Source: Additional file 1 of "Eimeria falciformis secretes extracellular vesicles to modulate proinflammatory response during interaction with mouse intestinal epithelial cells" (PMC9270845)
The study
The authors put freshly excysted sporozoites of the mouse gut parasite Eimeria falciformis on mouse intestinal epithelial cells (MIECs) inactivated with 4% paraformaldehyde for 20 min, collect what is released into the medium, and test the vesicle fraction on MIECs.

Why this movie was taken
It is the non-treated control, before incubation. The control is inactivated MIECs in Exo-clear medium with no sporozoites, prepared in parallel with the parasite cultures, which were kept 18 h at 37 °C and 5% CO2. Companion movies show parasite plus inactivated MIECs before incubation, and both conditions after it. One greyscale panel with black side bars; no fluorescent marker is mentioned. It looks like transmitted light, but the microscopy method, frame interval and scale are not given. The red clock runs from 00:00:00 to 00:00:20, probably hours:minutes:seconds, so about 20 s.

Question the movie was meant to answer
What do the inactivated cells without parasites look like at the start, and does anything move or change in the field?

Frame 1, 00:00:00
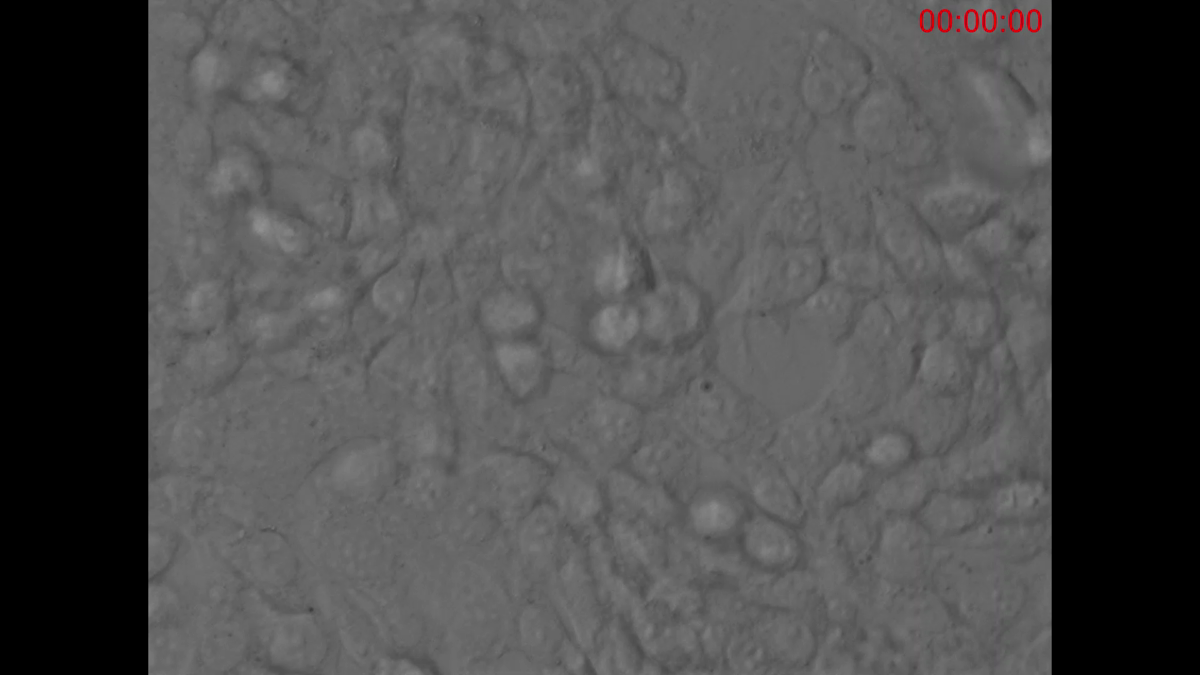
The mouse intestinal epithelial cells here are a fixed layer, chemically stopped while keeping their shape. In life such cells adhere to each other and the substrate, remodel actin, traffic membrane and release vesicles of their own. Paraformaldehyde crosslinks their proteins, which should halt those activities but leave a host surface that sporozoites can touch. Presumably that is the logic of the design: *Eimeria* sporozoites, which in their host glide and secrete proteins from apical organelles to invade, meet host cells that should contribute little to the medium. This control, without parasites, tests what the cells alone look like and do.

The layer is crowded but incomplete. Most cells are spread and polygonal or elongated, pressed against neighbours, and several still show a nuclear outline with nucleolus-like spots, so fixation has kept their architecture. Several cells border a smooth patch that is probably bare substrate. Scattered rounded, brighter cells, some in pairs or small clusters, stand taller; they may have been loosely attached, dying or dividing when fixed, and shape alone cannot decide. I see no clear sporozoites, as expected; the small dark grains could be debris, but the most prominent one, beside the central cluster, is dirt in the optics and not part of the culture. A single frame cannot show whether anything moves, and intact shape does not itself prove inactivation.

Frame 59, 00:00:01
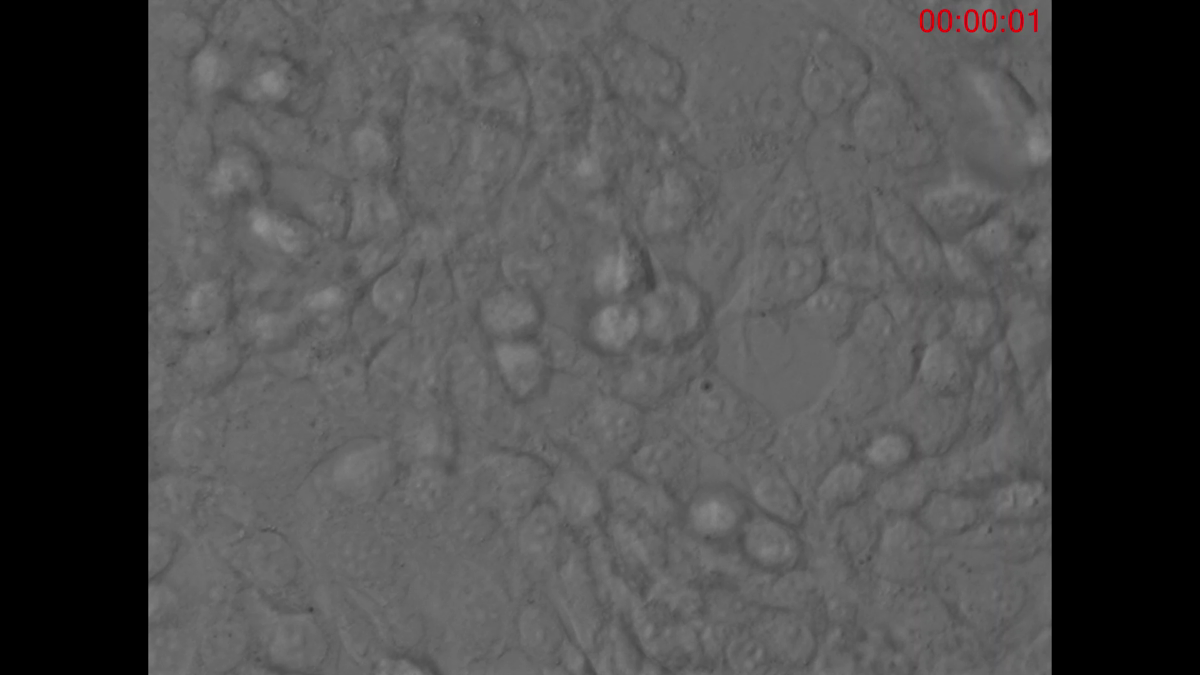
The fixed epithelial cells do nothing visible over these nearly two seconds. Flattened cells keep their outlines and nuclear spots, the margin around the smooth gap neither advances nor retracts, and the rounded cells stay beside the same neighbours without blebbing or detaching. One tiny granule is an exception: at a border between two spread cells far from the gap, a bright-and-dark speck flickers and wobbles by less than its own width. This is probably thermal jitter of a particle that is tethered or caught in a pocket of fluid, which needs no living cell.

The stillness of the cells fits crosslinking but is weak evidence for inactivation. Living epithelial cells usually crawl and reshape over minutes, so they would look just as still for two seconds. Faster processes, such as organelle transport at around a micrometre per second, might show, but the low contrast and unknown scale could hide them. The interval is more informative about parasites: *Plasmodium* sporozoites can glide at micrometres per second (PMC12884444), and I see no such body crossing the cells, as expected for this control.

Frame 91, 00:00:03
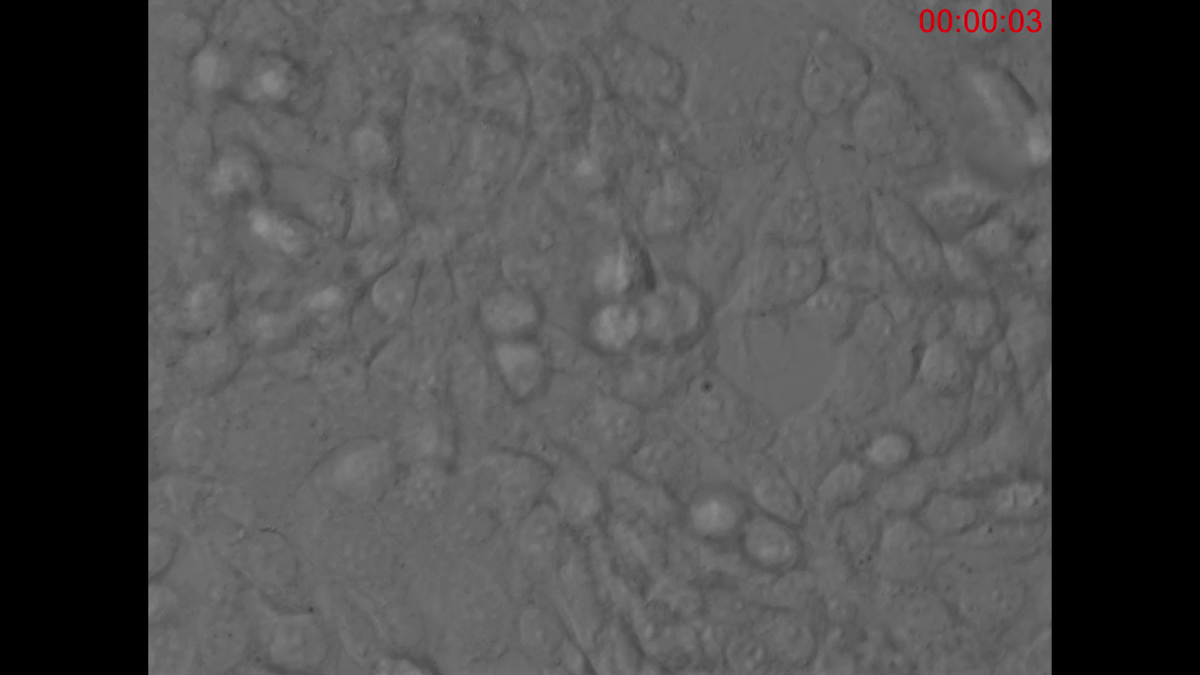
The fixed epithelial layer again shows no cell activity over this second. Spread cells keep their borders and fine tapering edges, and the paired rounded cells and the brighter central cluster hold their shapes and contacts. The faint line inside the smooth gap looks weaker now, but with the gap's margin unmoved, that is compression softening fine detail and not a retracting cell edge.

The rounded cells are the more useful test. In living, dying cells, actomyosin pressure can push out membrane blebs within seconds to tens of seconds, and none appears here. That fits a crosslinked cortex that can no longer contract, though a quiet living cell could look the same for three seconds. No sporozoite-like body glides through. Vesicle release remains untested, since most extracellular vesicles are too small to resolve in this kind of image.

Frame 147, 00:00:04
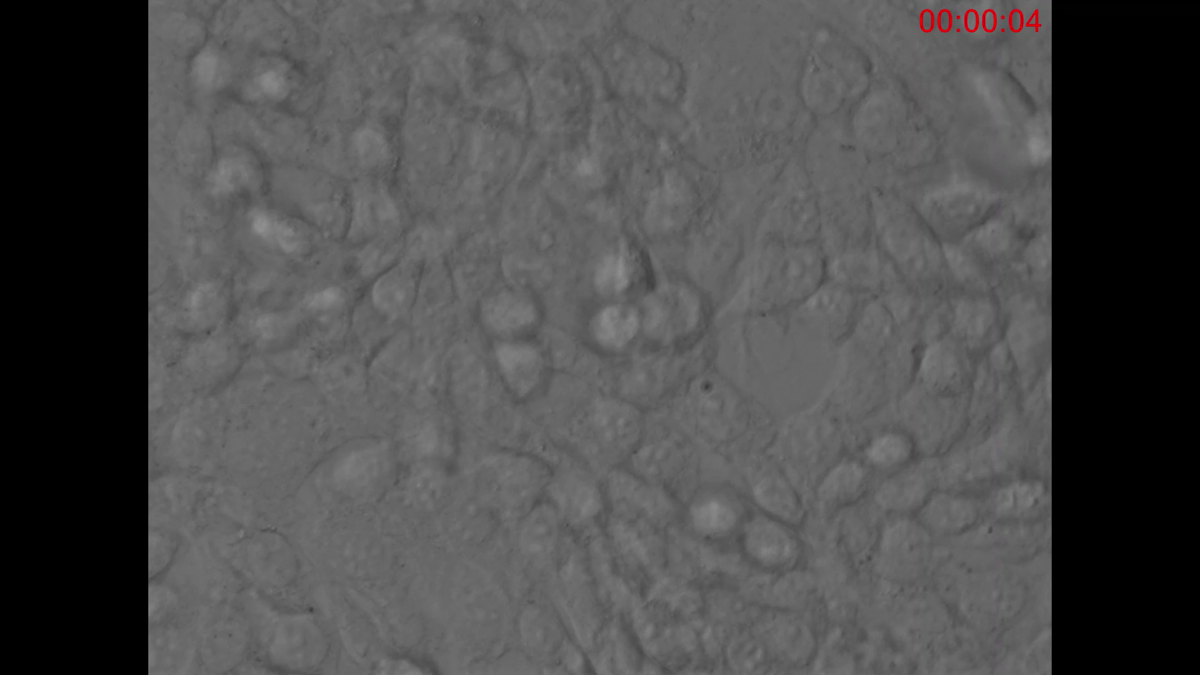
The fixed epithelial layer still does nothing visible over these nearly two seconds. Its cells keep their borders, nuclear spots and contacts, and the rounded cells show no blebs. The faint line within the smooth gap is still discernible and follows the same course, which supports the earlier view that its weakening was an imaging effect rather than a retracting cell edge.

The gap is a useful place to look, because in living epithelia a free edge is where actin polymerisation drives ruffles and filopodia. Here the small spurs on its upper margin neither lengthen nor withdraw, as expected if paraformaldehyde has locked the actin network and its membrane anchors. Live protrusions, however, often move only about a tenth of a micrometre per second or less, so two seconds at unknown scale cannot separate fixed from slow. No sporozoite-like body enters.

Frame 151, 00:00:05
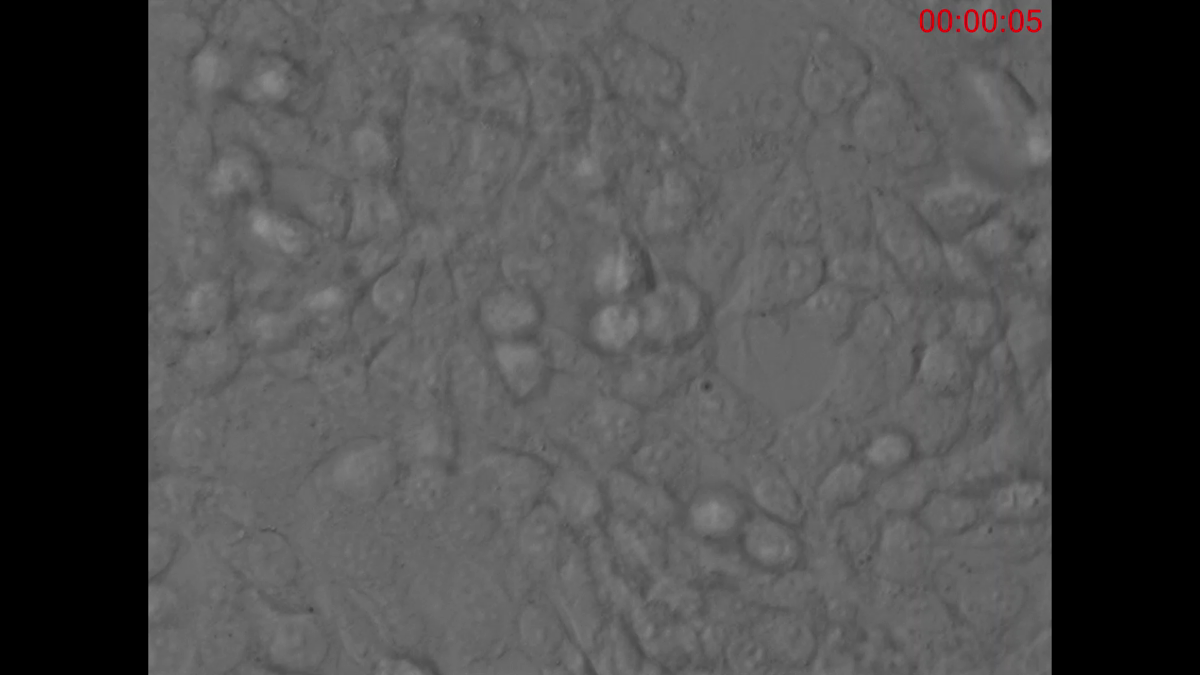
The fixed epithelial layer does not change across this step, which lasts little more than a tenth of a second, so it adds no test of its own. The spread cells keep their borders, the rounded pairs keep their contacts without blebbing, and no sporozoite-like body appears.

The cell interiors are more informative when compared with the start, about five seconds ago. Nucleolus-like spots and the small bright granules in a cell bordering the smooth gap keep the same arrangement. In living cells, motors and active cytoplasmic stirring make vesicles and other granules jiggle or travel within a second, whereas nucleoli barely move. The still granules therefore fit a crosslinked cytoplasm, though compression and low contrast could hide small displacements and some granules may be surface debris.

The faint line within the gap persists, so part of what I called bare substrate may be covered by a very thin, spread cell edge, preserved by fixation. If so, that edge is not ruffling either.

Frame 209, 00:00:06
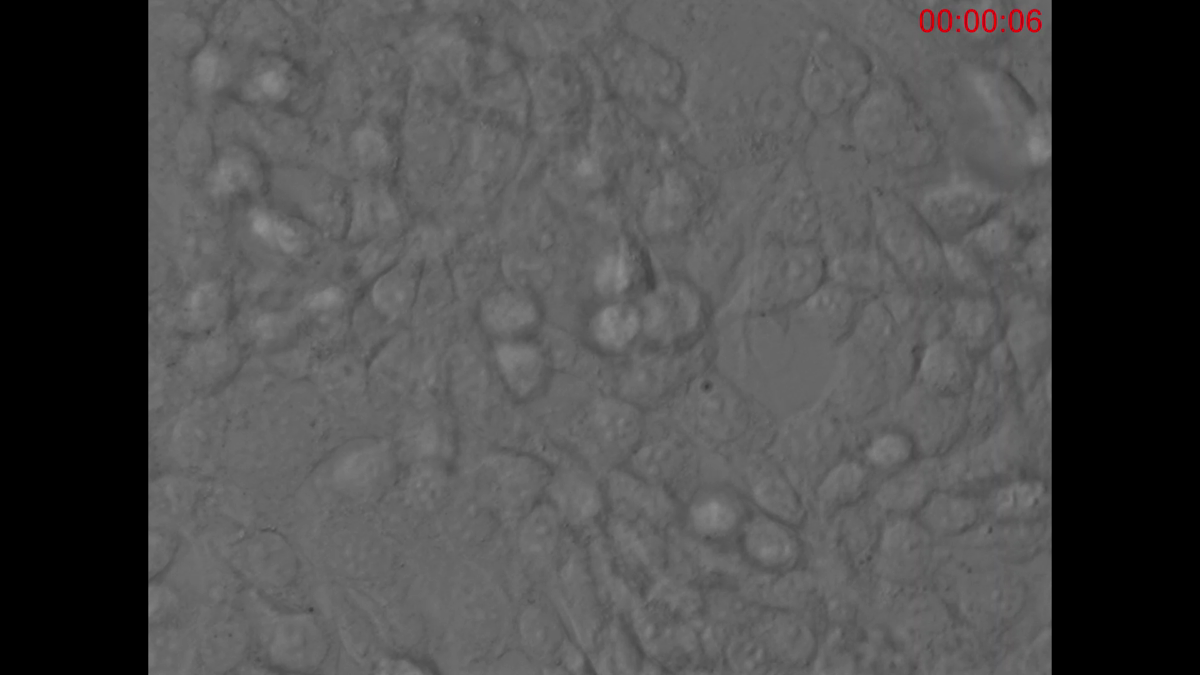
The fixed epithelial layer stays inactive for nearly two more seconds. The spread cells keep their borders and nuclear spots, the spurs on the gap margin do not move, and no sporozoite-like body appears. The faint line in the gap fades and sharpens without changing course, so it is contrast flicker and not a cell edge moving. The granule at the border of two cells far from the gap goes on flickering and shifting within the same spot, as a confined particle in fluid would.

The rounded cells neither rock nor separate from their neighbours, which suggests that they remain anchored and the medium is quiet, although that would also hold for living cells.

The lack of blebs argues against active contraction, but fixation does not rule out blebbing altogether. In brain slices left in paraformaldehyde, blebs appeared by 90 min (PMC10521345), and paraformaldehyde alone has been used to make cultured cells shed plasma-membrane vesicles over hours (PMC13613478). No such blister grows here, but about seven seconds is too short to exclude slow shedding. That matters because membrane shed by fixed cells could contribute to the collected vesicles, which makes the later no-parasite control important.

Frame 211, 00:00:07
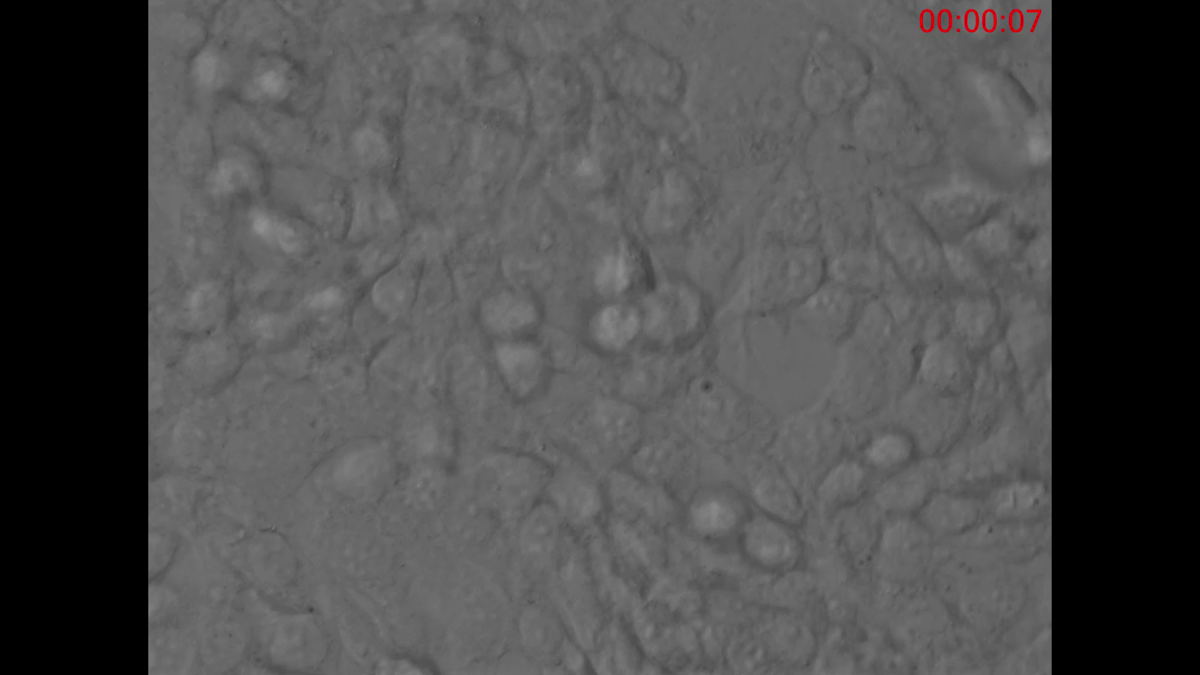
The fixed epithelial layer does not change, and could hardly be expected to, since this step lasts less than a tenth of a second. Cells around the gap keep their borders, nuclear spots and granules, the dark crevice beside the rounded cell to the right of the gap neither opens nor closes, and no sporozoite-like body appears.

Since the start, the steady outlines have also given no sign of swelling or shrinkage in the Exo-clear medium. Living cells adjust their volume by pumping ions, whereas paraformaldehyde stops that regulation and can make membranes leaky, as brain slices kept in it for hours show (PMC10521345). Aldehyde-fixed cells may still shrink or swell passively, so stable outlines say little about fixation, and osmotic changes often take tens of seconds to minutes. Seven seconds of stillness remain consistent with inactivation without proving it.

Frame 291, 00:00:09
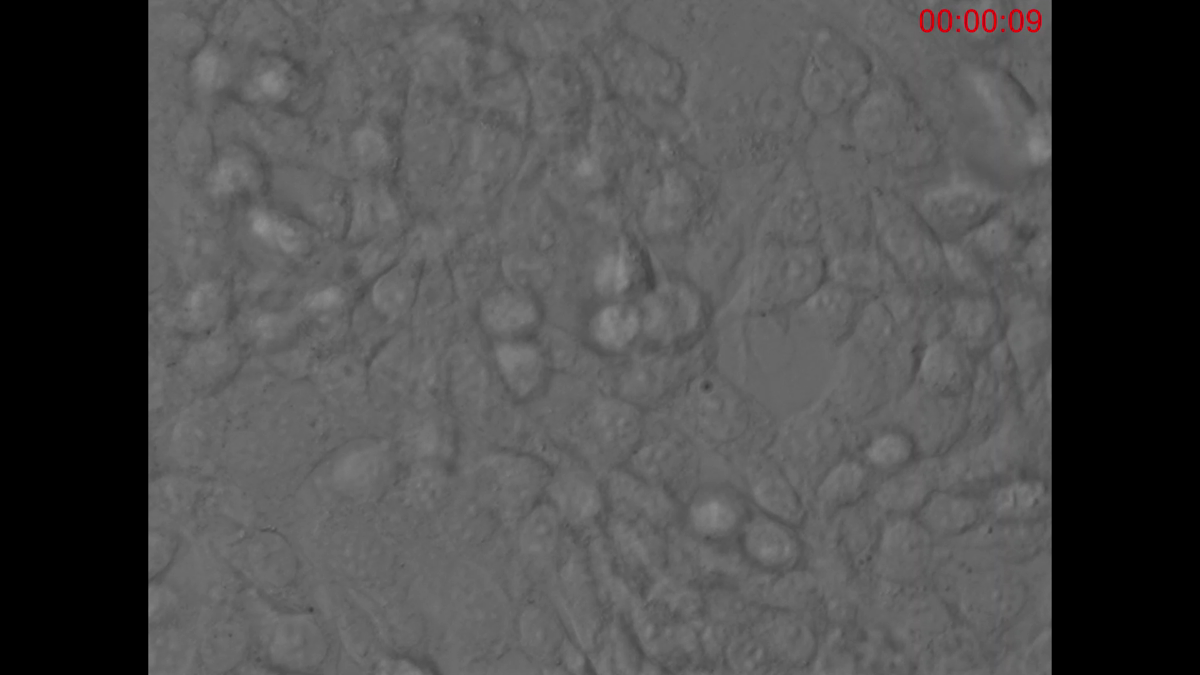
The fixed epithelial layer shows no cell activity over these nearly three seconds: the spread cells keep their borders and nuclear spots, the gap's margin and spurs hold their position, and the rounded cells neither bleb nor detach. No sporozoite-like body appears.

The tiny dark specks beside the cells below the rounded pairs keep the same grouping. This matters because death alone would not stop small particles moving: in a dead but fluid cytoplasm, or in the medium, thermal motion would still make them jitter. The wobbling granule at the cell border far from the gap does just that, flickering within a second while staying in one place. Its motion shows that jitter of a small particle can be seen in this recording, so the stillness of the other specks carries more weight. They are probably held in a gelled, crosslinked interior or stuck to the surface, although smaller jitter would be missed.

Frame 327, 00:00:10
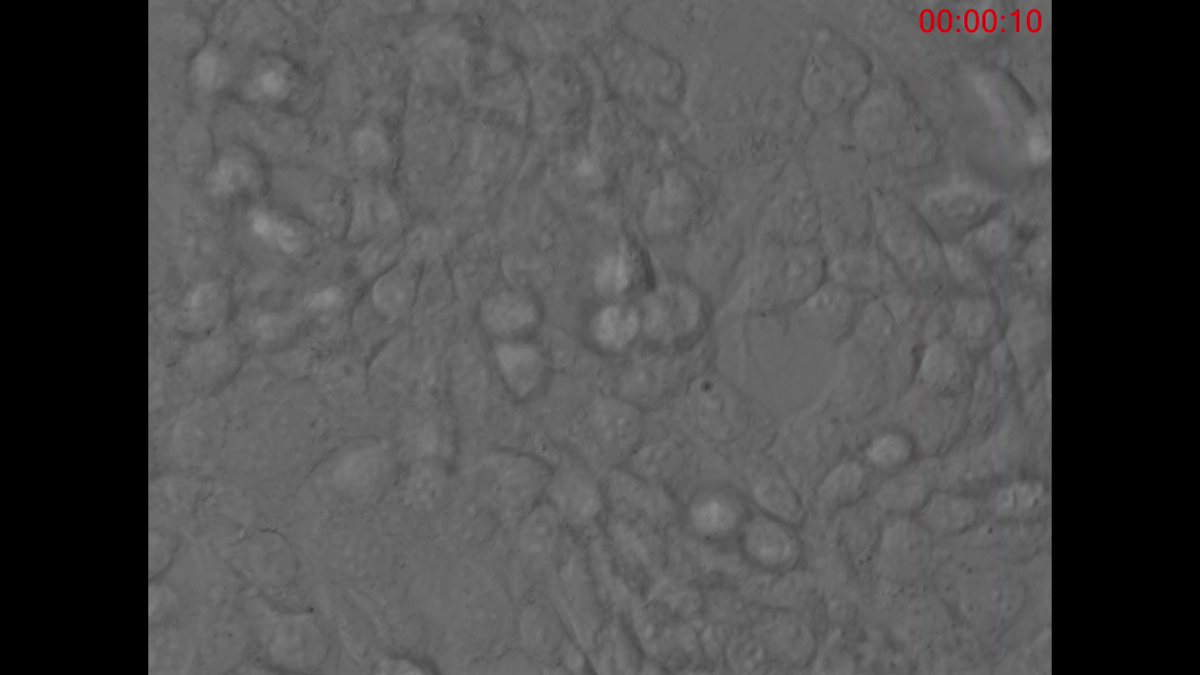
The fixed epithelial layer remains visibly inactive over this second: spread cells keep their borders, the rounded pairs keep their shape and contacts, and the small specks grouped near the cells below them hold their places. No sporozoite-like body appears.

What has changed is the weight of the accumulated evidence. If the rounded cells are roughly 10–15 µm across, a typical size for detached epithelial cells, a live edge moving at about 0.1 µm per second would have shifted by around 1 µm since the start, a noticeable fraction of a cell. The spurs and margin of the gap have shown no such drift, so active ruffling there is now less likely than the shorter comparisons could show. This fits actin locked by paraformaldehyde, but a resting live edge can also stay still, and slow crawling would still escape notice. Vesicle release remains untested.

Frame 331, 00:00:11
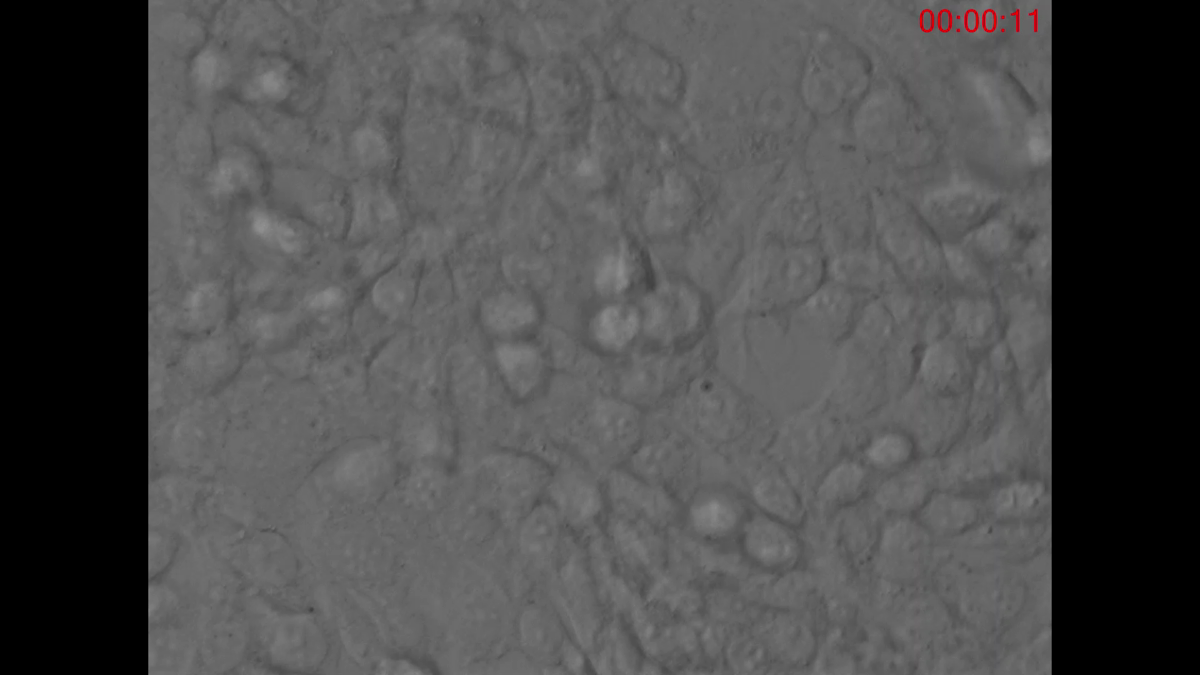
The fixed epithelial layer does not change across this step, which lasts little more than a tenth of a second. The spread cells keep their borders, the gap's margin and spurs stay put, and the small group of specks holds its place. The fine cell texture looks slightly smoother, but it softens across the whole field while outlines stay fixed, so it is compression and not a change in the cytoplasm. No sporozoite-like body appears.

Since the start, the paired rounded cells have kept the same contact, neither pinching further nor spreading apart. If some are daughters caught in division, this does not show that division was stopped: in living animal cells a cleavage furrow typically closes over several minutes, so it would move only a few tenths of a micrometre in eleven seconds. Paraformaldehyde should have frozen any such ring of actin and myosin, but only the frames after incubation could reveal whether these pairs stay as they are.

